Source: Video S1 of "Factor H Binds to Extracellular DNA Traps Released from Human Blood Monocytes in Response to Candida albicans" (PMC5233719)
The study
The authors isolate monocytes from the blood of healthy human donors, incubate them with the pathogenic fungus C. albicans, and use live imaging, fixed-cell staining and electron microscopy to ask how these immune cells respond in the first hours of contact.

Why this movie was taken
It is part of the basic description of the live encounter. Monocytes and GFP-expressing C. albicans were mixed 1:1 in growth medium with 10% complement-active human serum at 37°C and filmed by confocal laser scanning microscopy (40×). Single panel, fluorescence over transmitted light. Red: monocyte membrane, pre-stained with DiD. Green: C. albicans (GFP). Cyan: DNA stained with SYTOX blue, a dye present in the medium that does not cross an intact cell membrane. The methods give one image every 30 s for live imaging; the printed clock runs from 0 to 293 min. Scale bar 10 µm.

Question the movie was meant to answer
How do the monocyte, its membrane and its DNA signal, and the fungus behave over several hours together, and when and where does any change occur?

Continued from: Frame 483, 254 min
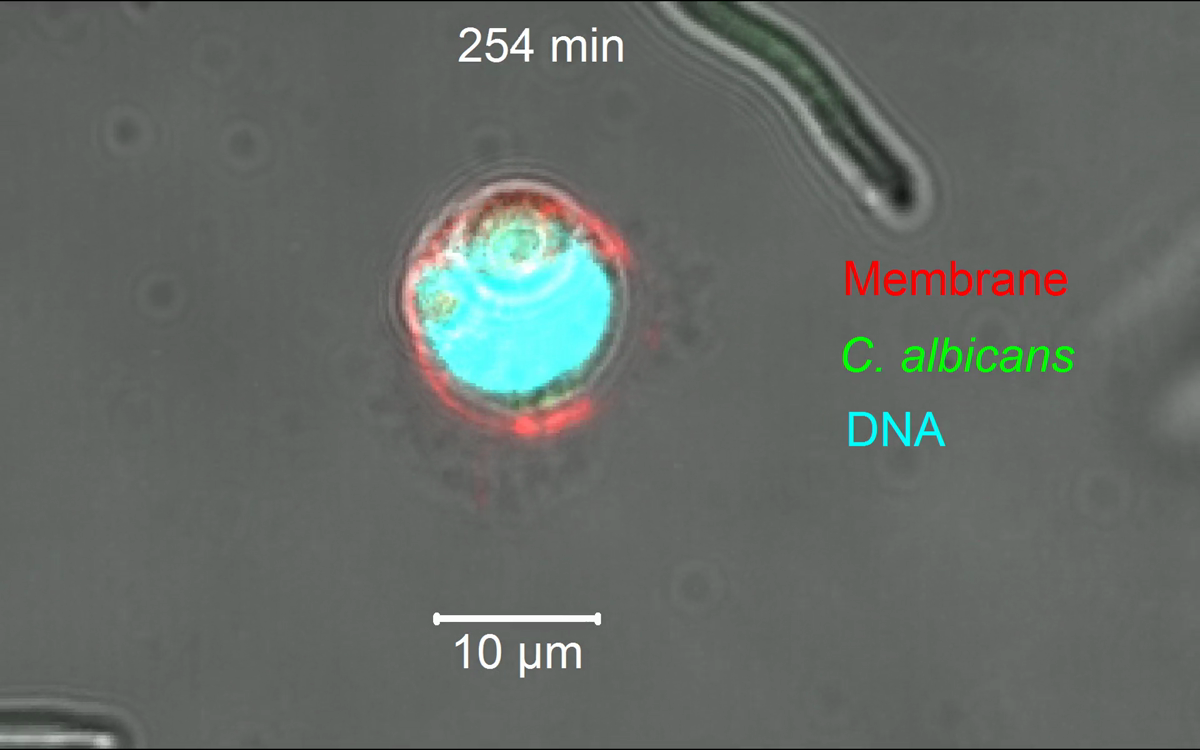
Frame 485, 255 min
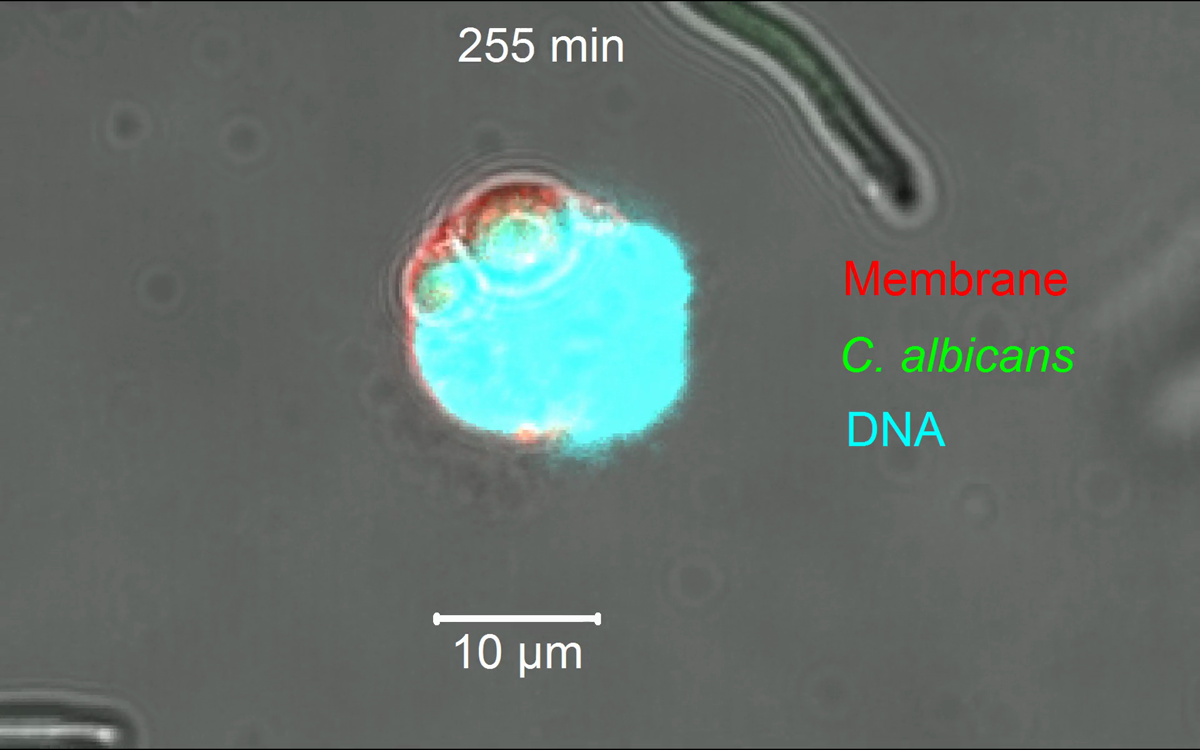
The dead monocyte has now expelled its DNA through the torn flank. Within one imaging step after the membrane is caught opening, SYTOX-labelled DNA bursts about 5 µm past its old edge and also fills the remaining cytoplasm. The DNA area widens from about 12 to 17 µm and more than doubles in extent, then changes little in the next image apart from a softer, frayed fringe. This sudden release followed by slowing suggests that swollen, decondensed chromatin was held under pressure until the surface membrane gave way; tearing and release are too close in time to separate. The cell has been permeable for about 85 min, so passive expansion is more likely than active contraction. In neutrophils, chromatin swelling has been shown to drive such a rupture [PMC6138659].

The loose DiD flaps disappear from the breached side, while a DiD-lined cup survives around both fungi. DNA leaves mainly away from them, and both stay in place with GFP and no hyphae. The outside hypha remains over 10 µm away, so it pierced nothing. The sequence fits lytic extracellular trap release, although trap proteins are unlabelled and capture or killing is not shown.

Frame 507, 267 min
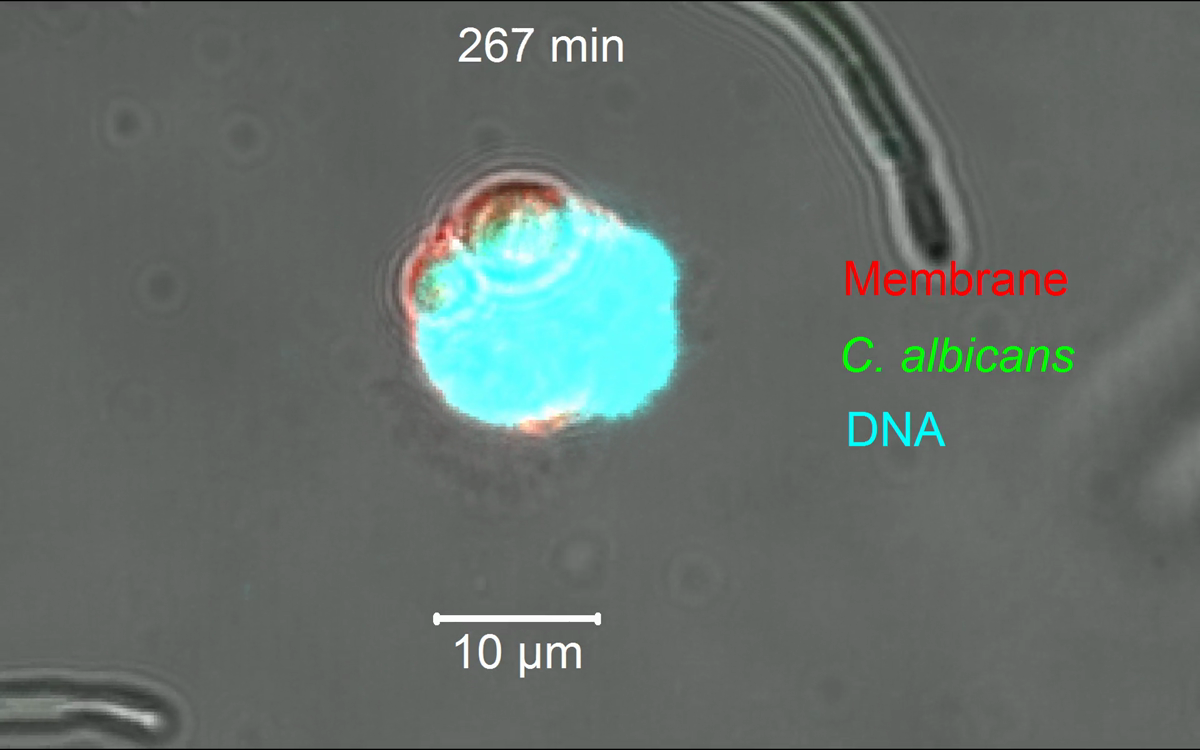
The dead monocyte's DNA has stopped expanding and stays as a compact cloud anchored to the cell remnant. The soft fringe beneath the breach is mostly gone by 257 min, the one near the larger fungus fades more slowly, and the cloud narrows from about 17 to 16 µm, losing roughly a tenth of its area. Once the pressure was spent, tangled chromatin probably held itself together, so cohesion limits spreading after rupture. The slight shrinkage could be recoil, but bleaching or loss of thin strands from the plane would look similar, and saturation hides the interior.

The DiD-lined cup still holds both fungi, which form no hyphae. Their GFP weakens somewhat, but overlying SYTOX and focus prevent any reading of viability.

Outside, the hyphal tip advances about 0.3 µm/min, partly because its shaft swings sideways, and a second hypha on the opposite side extends at about 0.2 µm/min. Neither touches the DNA, so this cloud is not visibly capturing or stopping them.

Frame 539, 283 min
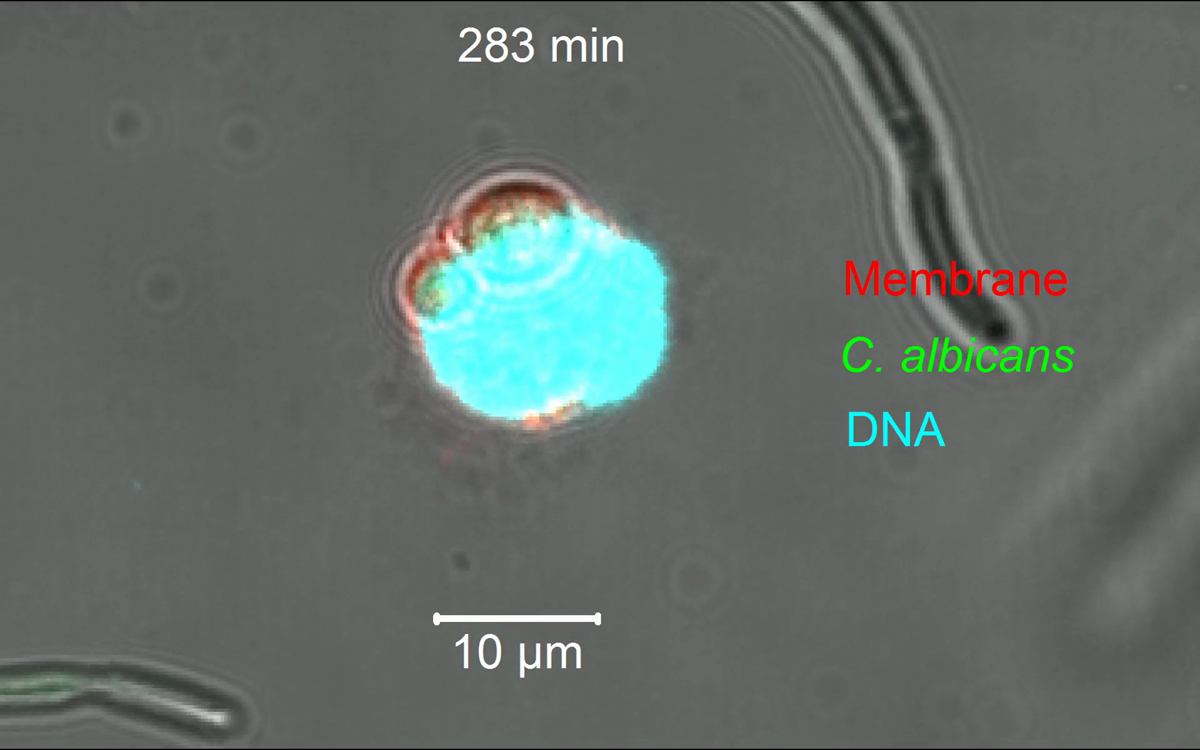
The dead monocyte's DNA remains a compact, anchored cloud and shrinks slowly, nearly 30 min after its release. It narrows from about 16 to 15 µm, mostly by gradual retreat of the expelled side, and the edge there becomes smoother. This favours settling or recoil of tangled chromatin over further spreading. Bleaching or slow trimming by DNases, which human serum is known to contain, could look similar.

The DiD-lined remnant still holds both fungi and follows each more closely, leaving a deeper notch between them; the smaller fungus protrudes slightly more as the DNA beside it recedes. Both retain GFP, but neither forms a hypha. The outside hyphae show that the medium supports filamentation, so confinement, earlier phagocytic damage or overlying DNA may restrain the enclosed fungi; viability is unproven.

Outside, the tips advance about 0.4 and 0.25 µm/min, partly through shaft movement. The nearer hypha's tip grows away from the cloud, and neither hypha touches it, so trapping remains untested here.

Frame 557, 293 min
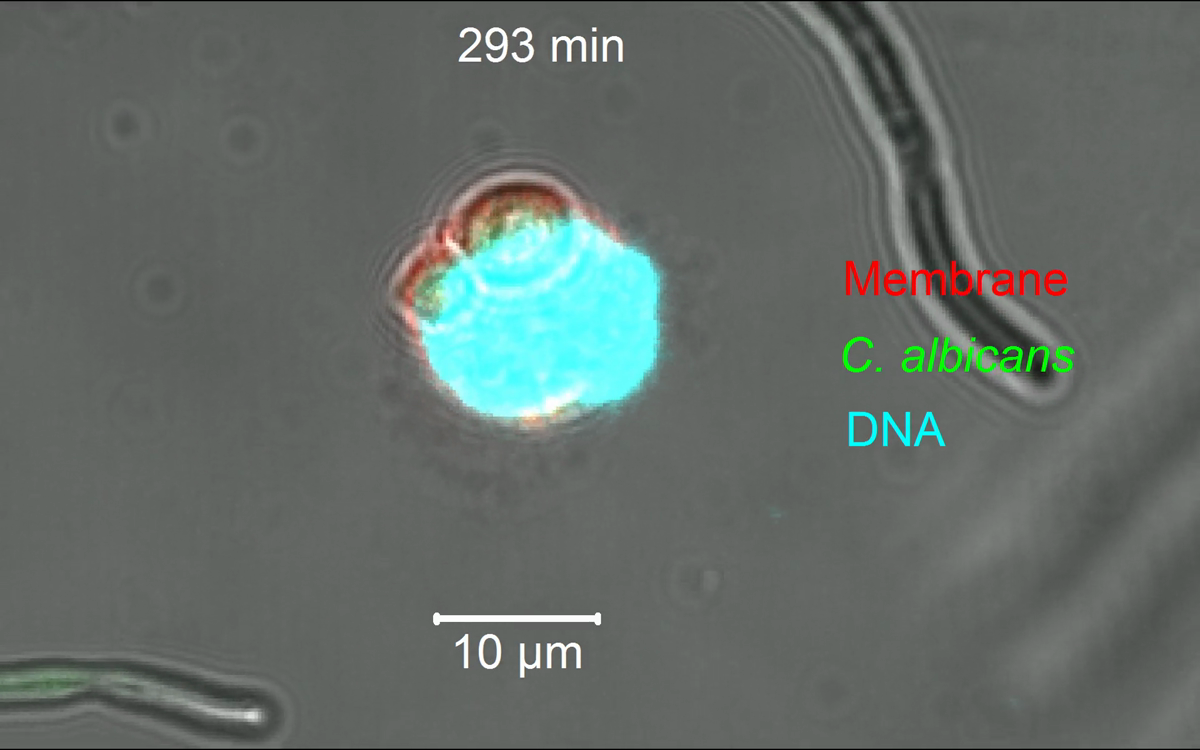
The dead monocyte ends as a slowly settling remnant: its expelled DNA stays in one anchored cloud almost 40 min after rupture. The cloud narrows only from about 15 to 14.5 µm, again mainly on the expelled side. That suits slow recoil or compaction of tangled chromatin, although bleaching or nuclease trimming remains possible.

The DiD-lined remnant still holds both GFP-positive fungi. Its edge over the smaller one becomes slightly pointed by 293 min, probably as membrane drapes or shifts over it; the change is too small and late to call a germ tube. Outside, the nearer hypha extends about 0.45 µm/min and curves away, while the other gains about 0.2 µm/min; neither meets the DNA.

Over the whole movie, spreading stopped first, then the nucleus rounded, the plasma membrane became permeable, chromatin filled the cytoplasm and the surface tore. This order supports lytic, trap-like DNA release without visible hyphal piercing, but neither trap proteins nor fungal killing was tested here.

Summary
The monocyte engulfs or firmly holds a *C. albicans* yeast, then dies in an ordered sequence that ends with its DNA outside. Until about 60 min it ruffles and spreads, probably through actin turnover, with its yeast in a DiD-lined wrap. From 60–84 min it withdraws its skirt and rounds up; the DiD fading over this time is mostly focus drift. Its nucleus rounds from about 106 min and appears to swell by 151 min while still excluding SYTOX. From about 170 min the plasma membrane is permeable and SYTOX labels the nucleus, yet the DNA stays confined for over an hour. From about 218 min the nucleus slowly expands, and from 247 to 253 min chromatin floods the cytoplasm, probably through a failed nuclear envelope. At 253–254 min the surface membrane opens beside the DNA, and by the next image DNA has burst out, probably by passive swelling. It then stays as an anchored, slowly shrinking cloud until 293 min. Both enclosed fungal bodies remain in the membrane remnant without clear hyphae.

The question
The movie answers the timing and place of events clearly for this one monocyte, and mechanism and fungal fate only partly. The 47 min frame shows a spread, SYTOX-negative cell; 120 min, a rounded cell whose nucleus still excludes dye; images at 169 and 171 min bracket the start of membrane failure; 253 min shows DNA filling the cytoplasm inside a DiD margin; 254–255 min show tearing and release on the flank beside the DNA, too close together to say whether anything held the DNA once the membrane opened; 293 min shows the anchored cloud. No hypha visibly pierces the cell. The sequence resembles lytic extracellular trap release, but trap proteins, capture and killing are untested, and one optical plane cannot prove phagosome closure.

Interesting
First, the plasma membrane admits SYTOX about 85 min before DNA escapes. Small pores may precede a separate mechanical rupture of nuclear envelope and cortex. Neutrophil trap release is known to vary here: ionomycin opens pores and lets dye in before DNA leaks, whereas with PMA nuclear swelling comes first [PMC5423591]. This monocyte rounds its nucleus before dye entry and expands its chromatin long after it. The delay is certain here; its cause is a guess. Dextrans of graded size, a nuclear lamina marker and inhibitors of gasdermin pores or NINJ1 could test this.

Second, the enclosed fungi stay hypha-free for nearly five hours while hyphae outside extend, even after the host lyses. Yet the smaller body gains GFP late, so growth of a bud or movement into the plane is possible. Early phagocytic damage, confinement or DNA could restrain them. The contrast is clear but covers few fungi, and viability is unknown. Viability dyes, DNase after release and regrowth assays would help; three-dimensional imaging with a cell-wall stain would show whether the smaller body is a bud.

Third, DNA exits mainly away from the fungi, leaving their membrane cup intact. The nucleus's position may set the exit, or the phagosome may reinforce its side. I am moderately sure of the direction in this plane. Mapping exit sites in many cells in three dimensions would test it.

